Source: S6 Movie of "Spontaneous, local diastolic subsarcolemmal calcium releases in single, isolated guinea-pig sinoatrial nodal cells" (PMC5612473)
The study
The authors isolate single, spontaneously beating pacemaker cells from the sinoatrial node of guinea pigs and rabbits, load them with a calcium dye, and image calcium by confocal line scans and by a fast 2D camera, with and without beta-adrenergic stimulation.

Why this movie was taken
Line scans sample only a thin strip of the cell, so three guinea-pig cells were also filmed whole. This is the third cell, during superfusion with 1 µM isoproterenol (ISO), a beta-adrenergic agonist; S5 Movie is the same cell without it. Single greyscale panel: Fluo-4 fluorescence, brighter when calcium rises. Inverted fluorescence microscope, 63x oil lens, 35 °C. Images were acquired at 100 frames per second, 512 x 160 pixels; the file seems to repeat frames (about 251 distinct of 501), so its playback timing is unsure. No clock or scale bar is printed. The paper does not identify the other objects in the field.

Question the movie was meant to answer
With ISO present, where and when does calcium change across the whole cell, both during and between beats?

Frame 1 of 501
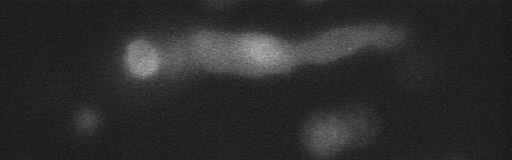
This is a single sinoatrial node cell, a long, slender pacemaker myocyte with a thicker middle and a tapering arm. Such cells normally beat unaided: between beats, inward currents, including the HCN "funny" current and calcium currents, depolarise the membrane until an action potential fires. L-type channels then admit calcium, which opens ryanodine receptors on the sarcoplasmic reticulum. SERCA pumps calcium back into the store, and the sodium-calcium exchanger expels it, carrying inward current as it does so. Isoproterenol raises cAMP and PKA activity, which in other work speeds firing, boosts calcium entry and hastens store refilling. The movie tests whether, under this drive, calcium rises only as whole-cell transients or also as local releases before each beat, which could depolarise the membrane through the exchanger.

The cell now looks to be between beats: Fluo-4 glows modestly and smoothly, with no discrete spark or wave front, though one frame cannot exclude a late decay phase. The brighter swelling mid-cell probably reflects greater thickness or dye around the nucleus, since widefield fluorescence sums through depth, rather than higher calcium. The bright round body at one end could be a bleb or a separate cell; whether it follows the beat should help tell.

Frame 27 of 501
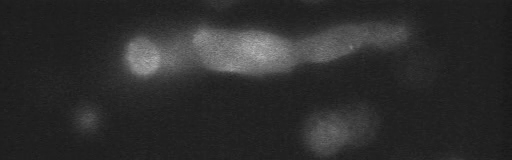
The cell finishes a decay, and its store then begins to release calcium from scattered sites, which fits ryanodine receptor clusters opening locally before release becomes general. Fluo-4 in the main body dims slightly until about frame 17, as if SERCA and the exchanger were clearing the last of the previous load. At frames 18–22 a strong patch flares at the body's upper edge, just on the blunt side of the mid-cell swelling, and a smaller one at the lower edge opposite. From frame 22 the far tip of the arm brightens and stays bright, and from frame 24 the lower edge of the blunt half follows. By now calcium is higher across the whole body, strongest along that edge and at the blunt end, while the middle of the arm gains much less.

The first patches fade while other parts of the cell are still at their low, so they are unlikely to be the uneven start of an action potential's release. The exchanger could turn their calcium into depolarising current, though no voltage is recorded. Sites as far apart as the body and the tip must have opened independently.

The round body has so far barely brightened, so it is probably not part of the beating cytoplasm. The mid-cell swelling gains little, as thickness or dye in a nucleus would explain.

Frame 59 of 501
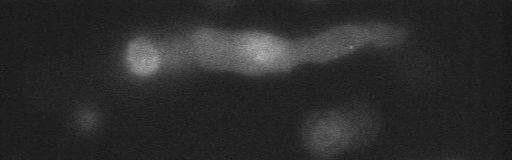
The cell fires a whole-cell calcium transient and then clears it. Between frames 28 and 31 Fluo-4 flares in body and arm almost together. A calcium wave creeping from cluster to cluster would probably be too slow, so an action potential has most likely opened L-type channels along the membrane and triggered ryanodine receptors nearly everywhere. The earlier patches therefore preceded the main release, though their part in triggering it remains unsettled.

Clearance is steep at first, with half the rise gone in about five frames, then slower, as expected from SERCA and the exchanger. In the movie of this cell without isoproterenol the same fall takes six to eight frames, which fits PKA relieving phospholamban's brake on SERCA, though neither is measured.

The mid-cell swelling brightens proportionally less, lags during the rise, and by frame 59 still holds about 15% of its gain when the surrounding cytoplasm holds about 5%. Thickness alone cannot explain this; slow calcium exchange with a nucleus could, as nuclear transients lag and decay slowly in ventricular myocytes (PMC6373492).

The blurred stretch toward the round body also flares, so the cell probably continues out of focus beyond its "blunt end". The round body looks about 60% brighter at the peak, but the added light grades smoothly across it without following its outline, so it is probably glow from that out-of-focus stretch.

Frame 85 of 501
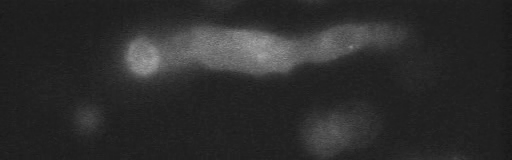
The cell finishes clearing calcium and then releases it from several sites in turn before its next beat. Fluo-4 sags in body and arm as SERCA presumably restocks the store and ryanodine receptors recover. A brief spot already flares at the body's upper edge beside the mid-cell swelling at frames 66–67, while most of the cell is still falling. At frames 75–79 the upper edge of the outer arm and the upper border of the blunt half brighten. A stronger patch follows at the lower edge of the blunt half at frames 78–82, then a rise along the upper edge. By now these have merged into a broad rise across the body and part of the arm, with the far tip lagging.

The upper edge beside the swelling and the lower edge of the blunt half have both been active in two successive cycles, which suggests favoured sites, perhaps with dense or sensitive receptor clusters near the membrane. The outer arm is too far away to have been lit by spread from the body, so several sites open independently. Whether they help trigger the beat remains open.

The mid-cell swelling fades or holds while its surroundings rise, strengthening the case for a slowly exchanging nucleus.

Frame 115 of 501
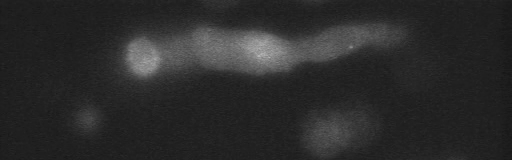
The cell completes a second beat. By frame 90 the patchy rise has become a near-synchronous transient in body, arm and the blurred stretch beyond, again fitting an action potential that opens L-type channels and recruits ryanodine receptors cell-wide. The two beats are about 58 frames apart. Successive frames differ throughout, with no sign of duplicated images, so at 100 frames per second the interval is about 0.58 s. In the movie without isoproterenol this cell beats about every 78 frames, so the rate here is faster, as the drug would predict.

More than half of the rise has gone from the cytoplasm by frame 95, then the fall slows, consistent with SERCA and the exchanger working against a shrinking load. No clear local release interrupts the decay, probably because ryanodine receptors are still recovering and the store is refilling.

At the peak the blunt end slightly outshines the mid-cell swelling, but from frame 95 the swelling is brightest and it fades slowly. Near-saturation blurs the comparison, yet a slowly emptying nucleus still fits. A dimmer oval appears in the arm at the peak. It empties in step with the cytoplasm around it, unlike the swelling, so an organelle or vacuole that excludes dye is a better guess than a second nucleus.

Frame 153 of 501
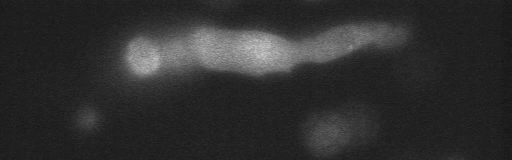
The cell makes local releases at widely separated places and then fires a third beat. While Fluo-4 is still settling, a patch brightens on the upper side of the body near where it narrows into the arm at frames 121–123, followed by smaller spots at the lower edge of the blunt half at frame 128 and the upper edge beside the swelling near frame 132. The strongest early release comes at frames 135–137 in the outer arm, near the tip, while the middle of the arm stays low. From frame 138 calcium then rises at the lower edge beside the mid-cell swelling and, separately, at the junction of body and arm. Each site presumably reflects ryanodine receptors that have recovered over a restocked store. The favoured region at the lower edge takes part again, but it is not the first, so the cell has many release sites rather than one leader.

By frame 147 body, arm and the blurred stretch have all flared, as an action potential would cause. The blunt end is now brightest, so the earliest sites are not where the signal peaks; greater depth or more releasable calcium there could explain this.

The beats are about 56 frames apart, close to the interval before. By frame 153 clearance is well under way, but cytoplasmic calcium is still above its pre-beat low.

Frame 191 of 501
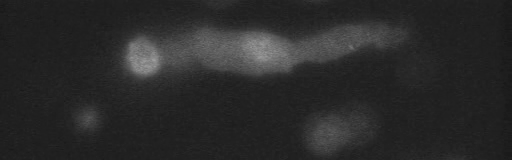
The cell clears its third transient and, before the next beat, makes a local release in the arm that dies out on its own. Cytoplasmic Fluo-4 falls in body and arm through frame 178, as SERCA and the exchanger would be expected to lower calcium and restock the store, broken only by faint, single-frame spots along the lower edge at frames 168–169. At frame 184 a spot appears at the upper edge of the arm, close to the body. It peaks at frame 185, nearly doubling the local signal, and fades by frame 189, about 50 ms in all. Unlike the fine persistent speck farther along the arm it comes and goes, so a brief opening of neighbouring ryanodine receptor clusters is likely; releases filmed in rabbit pacemaker cells last about as long (PMC3695077).

This release does not recruit the rest of the cell: the body stays near its low at frame 191. At the earlier spacing, the next transient is due near frame 204, so the spot falls late in the quiet phase. Any exchanger current it produced was evidently not enough to fire the cell at once, though it could add to depolarisation.

The mid-cell swelling again fades more slowly than its surroundings, as a nucleus might.

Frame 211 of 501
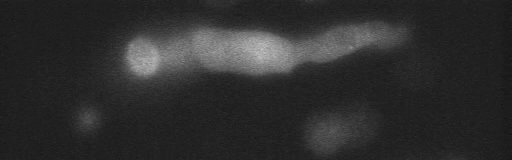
The cell fires a fourth beat after release builds at several places. From frame 192 calcium rises along the lower edge beside the mid-cell swelling, and by frame 194 also at the upper edge on the other side of it and where the body joins the arm. At frames 196–198 the outer arm and its tip brighten strongly while the middle of the arm lags. Calcium could not have spread from body to tip without crossing that stretch, so the outer arm probably opened its own ryanodine receptors, as it did before the third beat. The body's two edges have both been active before earlier beats, so familiar sites are recruited again in a different order. The arm site that flared at frame 185 shows no clear lead.

At frame 201 the whole cell flares, again fitting triggering by an action potential. The beat comes about 56 frames after the last, so the rhythm is steady. By frame 211 clearance has slowed, with cytoplasmic calcium still above its pre-beat low.

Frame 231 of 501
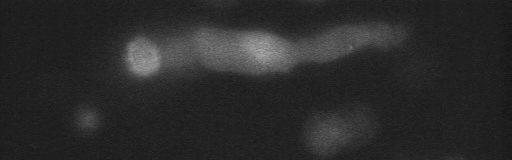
The cell spends this interval lowering calcium after its fourth beat. Fluo-4 dims gradually in the body, the arm and the blurred stretch beyond the blunt end, with no local release standing out above the flicker. SERCA and the exchanger are probably removing the last of the load while the store refills and ryanodine receptors recover.

The next transient is due near frame 257, so this quiet stretch covers roughly the first half of the interval between beats. The clear local releases so far came later in the cycle, which fits receptors needing time to recover, although small or out-of-focus events could be missed.

The mid-cell swelling fades less than the cytoplasm around it and stands out more clearly by frame 231. This repeats the earlier pattern and fits slow calcium exit from a nucleus, but without a nuclear marker its identity remains a guess.

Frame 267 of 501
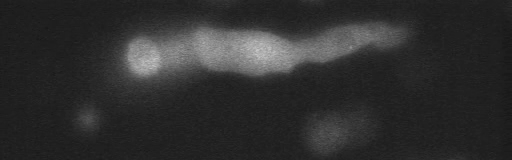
The cell fires a fifth beat, again after separate local releases. Cytoplasmic Fluo-4 sinks as SERCA and the exchanger would be expected to finish clearance. At frames 244–246 a spot flares at the upper edge of the arm close to the body, the same place as at frame 185, and fades without spreading, so this is a recurrent site. From frame 250 calcium rises on the lower side of the neck between body and arm, then strongly along the lower edge beside the mid-cell swelling, and at the upper edge opposite from frame 252. By frame 255 calcium is up across the main body and at the far tip of the arm, while the middle of the arm and the blurred stretch beyond the blunt end lag.

The outer arm and tip also led the mid-arm before earlier beats, so they too are recurrent early sites with their own release. The first releases come some ten frames before the flare, too early to follow an upstroke, and probably reflect local differences in ryanodine receptors. Those of the last few frames could fall on either side of it.

By frame 260 every region has flared, about 58 frames after the last beat, so the rhythm is not accelerating. At frame 267 clearance is well advanced, and the mid-cell swelling again starts to stand out.

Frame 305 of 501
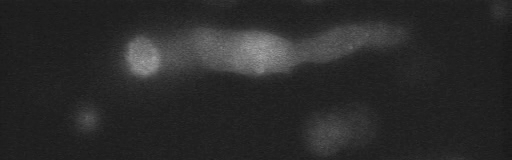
The cell clears its fifth transient and then releases calcium locally in the body, while still short of its next beat. Fluo-4 falls in body, arm and the blurred stretch through frame 292, consistent with uptake by SERCA and extrusion by the exchanger. At frames 299–301 calcium rises in a band across the blunt half of the body, strongest near its lower edge, and by frame 305 that band has faded. The lower edge beside the mid-cell swelling is now brighter instead, with a small bright spot there, while the arm stays low.

The second site does not look like a wave arriving from the first. At frames 302–303 calcium is already up beside the swelling and farther toward the arm, while the stretch between these places and the fading band is still dimmer. Separate groups of ryanodine receptors therefore probably opened in turn, although out-of-focus spread cannot be excluded. At the earlier rhythm the next transient is due near frame 318, so this activity falls late in the quiet phase, as at frame 185, but covers more of the cell. Fading without a general flare makes an action potential an unlikely cause of the first release. Exchanger current from it could add to depolarisation, though no voltage is recorded.

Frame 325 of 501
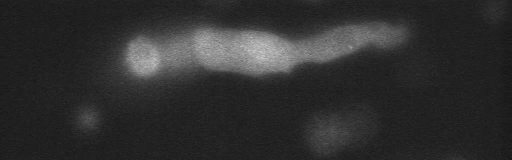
The cell fires its sixth beat about 59 frames after the fifth, so the larger local release at frames 299–305 did not bring the beat forward. The small bright spot at the lower edge is gone by frame 308, but the patch around it only fades gradually and is overtaken by a modest, diffuse rise from frame 311. By frames 312–315 this is strongest in the body, toward its blunt end and along both edges, with a smaller gain in the arm and the blurred stretch. The ramp could be many small ryanodine receptor openings, early calcium entry, or both. Exchanger current from it may add to late depolarisation, but the steady interval suggests that no single release sets the timing.

By frame 318 every region flares, as expected when an action potential triggers release cell-wide. The blunt end outshines the mid-cell swelling, whereas by frame 325 the swelling is again brightest while the cytoplasm clears. That reversal fits a nucleus that fills and empties late. The dim oval in the arm also recurs at the peak, so it is a fixed structure.

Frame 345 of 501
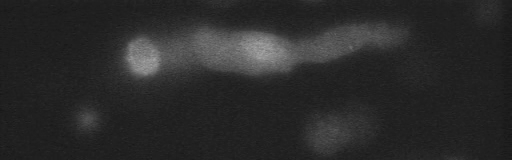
The cell spends this interval clearing its sixth transient, and no local release interrupts the fall. Fluo-4 dims smoothly through frame 345 in the body, the arm and the blurred stretch beyond the blunt end, faster at first and then more gradually. Because all these regions decline together, calcium removal is probably spread along the cell, with SERCA and the sodium-calcium exchanger working locally rather than calcium draining toward one place.

The lower edge and blunt half of the body, active at frames 299–305, stay quiet. The next beat is due near frame 375, so this is roughly the first half of the cycle. Silence here again fits ryanodine receptors that are still recovering and a store that is still refilling, although small releases could hide in the falling signal.

The mid-cell swelling stays brighter than the cytoplasm around it and fades more slowly, as a slowly emptying nucleus would. The round body dims a little in step with the blurred stretch, as overlapping glow from the cell beneath it would, so it still need not share the beating cytoplasm.

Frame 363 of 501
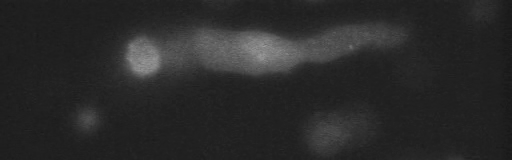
The cell reaches the low point of its cycle, and small local releases begin before the rest of the cytoplasm stirs. Fluo-4 in the body and the blurred stretch hardly falls any further, so release or leak and removal by SERCA and the exchanger are probably close to balance. Brief spots flare at the lower edge beside the mid-cell swelling at frames 352–353 and at the upper edge on its blunt side at frame 356. Both are places that have released calcium before earlier beats. The mid-cell swelling keeps fading and by frame 363 stands out less from the cytoplasm around it, as expected if a nucleus empties late.

From frame 361 calcium rises where the body narrows into the arm. It starts at the lower side and by frames 362–363 fills the width of the neck, a gain of about a third that is well above the flicker and covers an area like that of the arm release at frame 185. The next transient is due near frame 375, so ryanodine receptors here are opening at a similarly late stage, and exchanger current from them could begin to add to depolarisation.

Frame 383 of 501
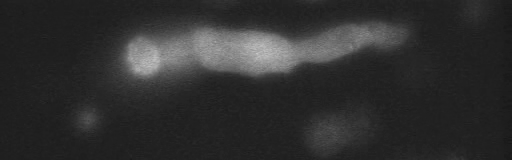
The cell fires its seventh beat after release moves through several sites. The rise where the body narrows into the arm does not die at once: through frame 366 it spreads weakly along the upper arm while the rest of the cell stays low. At frames 367–368 a patch flares in the lower part of the blunt half. By frames 369–370 Fluo-4 is up at the upper corner of the blunt end, and by frames 371–372 a bright spot stands at the lower edge beside the mid-cell swelling, with another near the neck. By frame 373 calcium is up across the body, more at its edges than around the swelling, and in the blurred stretch, while most of the arm lags. A margin brighter than the interior fits release or entry just beneath the membrane, where the exchanger could turn calcium into inward current.

By frame 376 every region flares, about 58 frames after the last beat. The early sites therefore shift between cycles while the rhythm holds, as expected if many sites contribute or if membrane currents set the timing. Clearance is well under way by frame 383, and the mid-cell swelling is re-emerging.

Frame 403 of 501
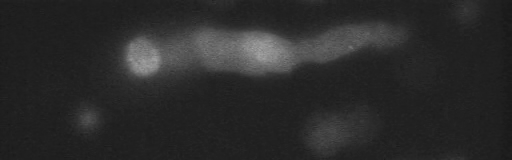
The cell clears its seventh transient, with one small local release on the way down. Fluo-4 dims steadily in the body, the arm and the blurred stretch beyond the blunt end through frame 403. At frame 391, about 0.14 s after the peak, a spot flares for only one or two frames at the body's upper edge beside the mid-cell swelling, a site that has released before several beats. Its ryanodine receptors, or some of them, can therefore open again while the general transient is still falling. Rabbit pacemaker cells also begin local releases on the descending part of the transient (PMC3695077).

The upper corner of the blunt end, active before this beat, fades along with its surroundings. The next transient is due near frame 433, and otherwise this first half of the cycle is quiet, which fits most release being held back until receptors recover and SERCA refills the store; neither is measured here. As the exchanger expels this calcium it should still carry inward current, so clearance itself may help early depolarisation.

The mid-cell swelling again outlasts the cytoplasm around it, as a slowly emptying nucleus would, while the round body dims slightly as the overlapping glow fades.

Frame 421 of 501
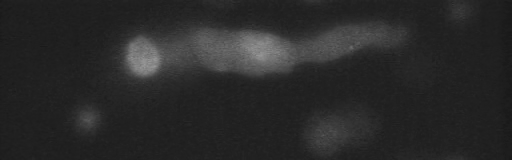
The cell reaches the late, low part of its cycle, and calcium is starting to leave the store again at the body's edges. Through frame 418 Fluo-4 sinks only slightly in the body and arm, so removal by SERCA and the exchanger is probably nearing balance with leak and small releases. A brief spot flares at frame 415 at the upper edge beside the mid-cell swelling, the site that was active at frame 391, and fades within about two frames. At frames 420–421 a faint, narrow patch appears along the lower edge of the body's blunt half, where none stood out at frame 418, while the arm and the rest of the body stay low.

Both are small, but they sit at places that have released calcium in earlier cycles and come as the next beat, due near frame 433, draws closer. A local ryanodine receptor release is therefore likely in each case. Any calcium released beneath the membrane there could drive inward exchanger current, though these patches alone would probably add little.

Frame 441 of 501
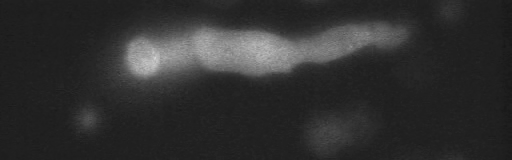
The cell fires its eighth beat, about 58 frames after the seventh, after releases at several separate sites. The lower-edge patch of the blunt half strengthens to frame 423, and at frames 423–426 a second release lights the middle of the arm, far from it. Calcium then rises through the blunt half and at the upper edge by frame 427. From frame 428 it rises steeply on the upper side of the junction between body and arm, while the blunt half goes on climbing more slowly. Such scattered starts fit local ryanodine receptor release better than uniform calcium entry, and exchanger current from them could add to late depolarisation.

By frame 434 every region flares, as an action potential would cause, though the mid-cell swelling lags its surroundings and a spot glows near the arm's tip. Release at the margins is expected: in rabbit pacemaker cells peripheral ryanodine receptor clusters form a mesh that follows the cell surface (PMC11592670). Body, arm and blurred stretch all peak within a frame or so of frame 435, but the blurred stretch then falls more slowly and is relatively bright at frame 438. The round body brightens with it, probably from overlapping out-of-focus light. Clearance is under way by frame 441.

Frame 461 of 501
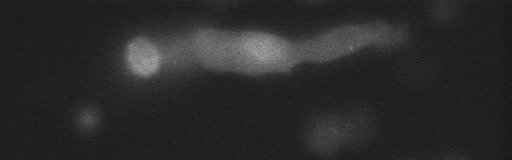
The cell clears its eighth transient. Fluo-4 drops most in the blurred stretch and the adjoining blunt end, where the signal had held up longest after the peak, and by frame 451 they are nearing the rest of the body and the arm. That slower start therefore did not leave a lasting calcium excess, as expected if SERCA and the exchanger work locally all along the cell. The decline then slows as the load shrinks.

Two small releases break the fall. At frames 452–454 a spot flares at the body's upper edge beside the mid-cell swelling, and at frame 454 another at the lower side of the neck leading into the arm. They come less than 0.2 s after the peak, as the early one at frame 391 did, so a few ryanodine receptor clusters recover well before the rest. The next beat is due near frame 492, and the remainder of this first half of the cycle is quiet.

The fine speck in the arm stands out as the cytoplasm dims, but it stays put from frame to frame, so it is probably a dye-filled organelle rather than a calcium spark. The round body loses light alongside the blurred stretch, consistent with overlapping glow. The mid-cell swelling again outlasts its surroundings.

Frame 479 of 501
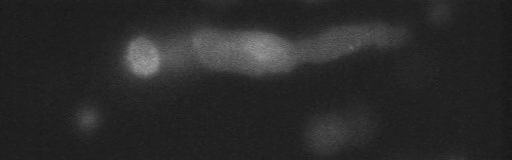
The cell finishes lowering calcium after its eighth beat, then begins local releases toward its blunt end. Fluo-4 settles slowly in the body and arm, as expected when SERCA and the exchanger have little load left. At frames 474–475 a faint patch brightens in the blurred stretch beyond the blunt end and fades, so the out-of-focus part of the cell probably makes local releases too. At frame 479 calcium is higher along the blunt end, most clearly near its upper corner and more weakly through the blunt half, while the arm stays low.

That corner was also among the early sites before the seventh beat, at frames 369–370, so it is probably a recurrent site, although not the first in every cycle. The rise shows the cell's end as a sharper border, which fits ryanodine receptors opening close to the membrane, where the exchanger could turn calcium into inward current. With the next beat due near frame 492, these releases again come late in the quiet phase. The rise at the blunt end is only just visible, and whether it spreads or dies out is still open.

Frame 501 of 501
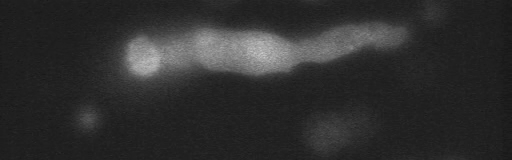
The cell fires its ninth beat, about 59 frames after the eighth, and the release at the blunt end's upper corner dies out first. By frame 483 that corner has faded, so this release neither spread through the cell nor fired it directly. A spot flares meanwhile at the lower edge of the body at frames 481–483, and Fluo-4 then rises diffusely through the body by frame 486. At frame 490 calcium is high in separate patches: at the blunt end's lower corner, along the lower edge near the swelling, and on the upper side where the body joins the arm, with dimmer cytoplasm between them. That pattern fits several ryanodine receptor groups opening independently rather than one wave.

By frame 494 every region flares, as expected from an action potential. The blunt end stays brightest at frame 497, and clearance is well advanced by frame 501.

Across nine beats, local releases appear mostly late in the cycle, at changing but recurring sites, while the rhythm stays steady. Together they could feed exchanger current into depolarisation, but showing causation needs voltage recording. Without isoproterenol this cell beats about a quarter less often and clears each transient more slowly, and it too makes late local releases, so the drug is not needed for them.

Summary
This sinoatrial pacemaker cell beats unaided, cycling calcium between its sarcoplasmic reticulum, its cytoplasm and the outside. Over the movie it fires nine whole-cell Fluo-4 transients, peaking near frames 32, 90, 146, 202, 260, 319, 377, 435 and 494. Spacing is 56–59 frames. No images are duplicated, so at 100 frames per second this is about 0.58 s.

Each flare involves body and arm almost together, as expected if an action potential opens L-type channels and triggers ryanodine receptors. Calcium falls by half in four to five frames and then more slowly, presumably through SERCA and the sodium-calcium exchanger. The first half of the cycle is mostly quiet, with a few small releases on the falling signal (frames 391, 452–454). In the second half every cycle shows local rises lasting roughly 10–60 ms. Some fade before the beat (frames 66, 121–123, 184–188, 244–246, 299–301, 415), others lead into the general rise (18–27, 78–85, 135–142, 192–198, 361–373, 421–431). Exchanger current from these releases could aid depolarisation, but voltage was not recorded.

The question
Largely answered for where and when. During beats, calcium rises throughout the cell within about 30–40 ms; the mid-cell swelling and the middle of the arm often lag, and the blurred stretch beyond the blunt end falls a little later than the body. Between beats, calcium first declines everywhere, then rises at separate sites, mainly in the last 0.2 s. Recurrent sites are the body's upper edge beside the swelling (frames 18–22, 66, 194, 252, 356, 391, 415, 453), its lower edge (78–82, 138, 193, 251, 302–307, 421–425), the junction of body and arm (121, 138, 184, 244, 361) and the outer arm and tip (22–28, 75–79, 135–137, 196–198). Releases that fade before the flare are the clearest evidence for activity between beats; those in the last few frames could follow the upstroke.

Compared with the movie of the same cell without isoproterenol, beats come every 57–58 frames rather than 78, and calcium falls by half in four to five frames rather than six to eight. Late local releases occur in both. Their numbers cannot be compared safely, because position and focus differ, and one cell cannot establish the drug's effect.

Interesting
1. The mid-cell swelling fills and empties later than the cytoplasm: 0.2 s after the peak it holds about 25% of its rise, against 15% around it. A nucleus with slow calcium exchange would do this, as in ventricular myocytes (PMC6373492), so each beat could carry a signal to gene regulation. I am fairly confident of the delay and moderately confident of the nucleus; a nuclear stain and confocal imaging would test it.

2. The rhythm hardly changes although local releases vary in size and place; the large release at frames 299–307 did not advance the next beat. Many small sites may average out, or membrane currents may set the timing. In rabbit pacemaker cells the average timing of all releases in a cycle predicts its length (PMC3695077), which would favour averaging. Recording voltage alongside calcium, then blocking ryanodine receptors or HCN channels, could separate these.

3. Early sites recur but take turns, and most lie at the cell's margin. The upper-edge site can fire again within 0.2 s of the peak, while most of the cell is still silent. Receptor clusters beneath the membrane may differ in sensitivity or recovery. I am confident of recurrence and less sure of depth, because widefield light blurs it. Longer confocal recordings, followed by staining the same cell for ryanodine receptors and the exchanger, would test it.

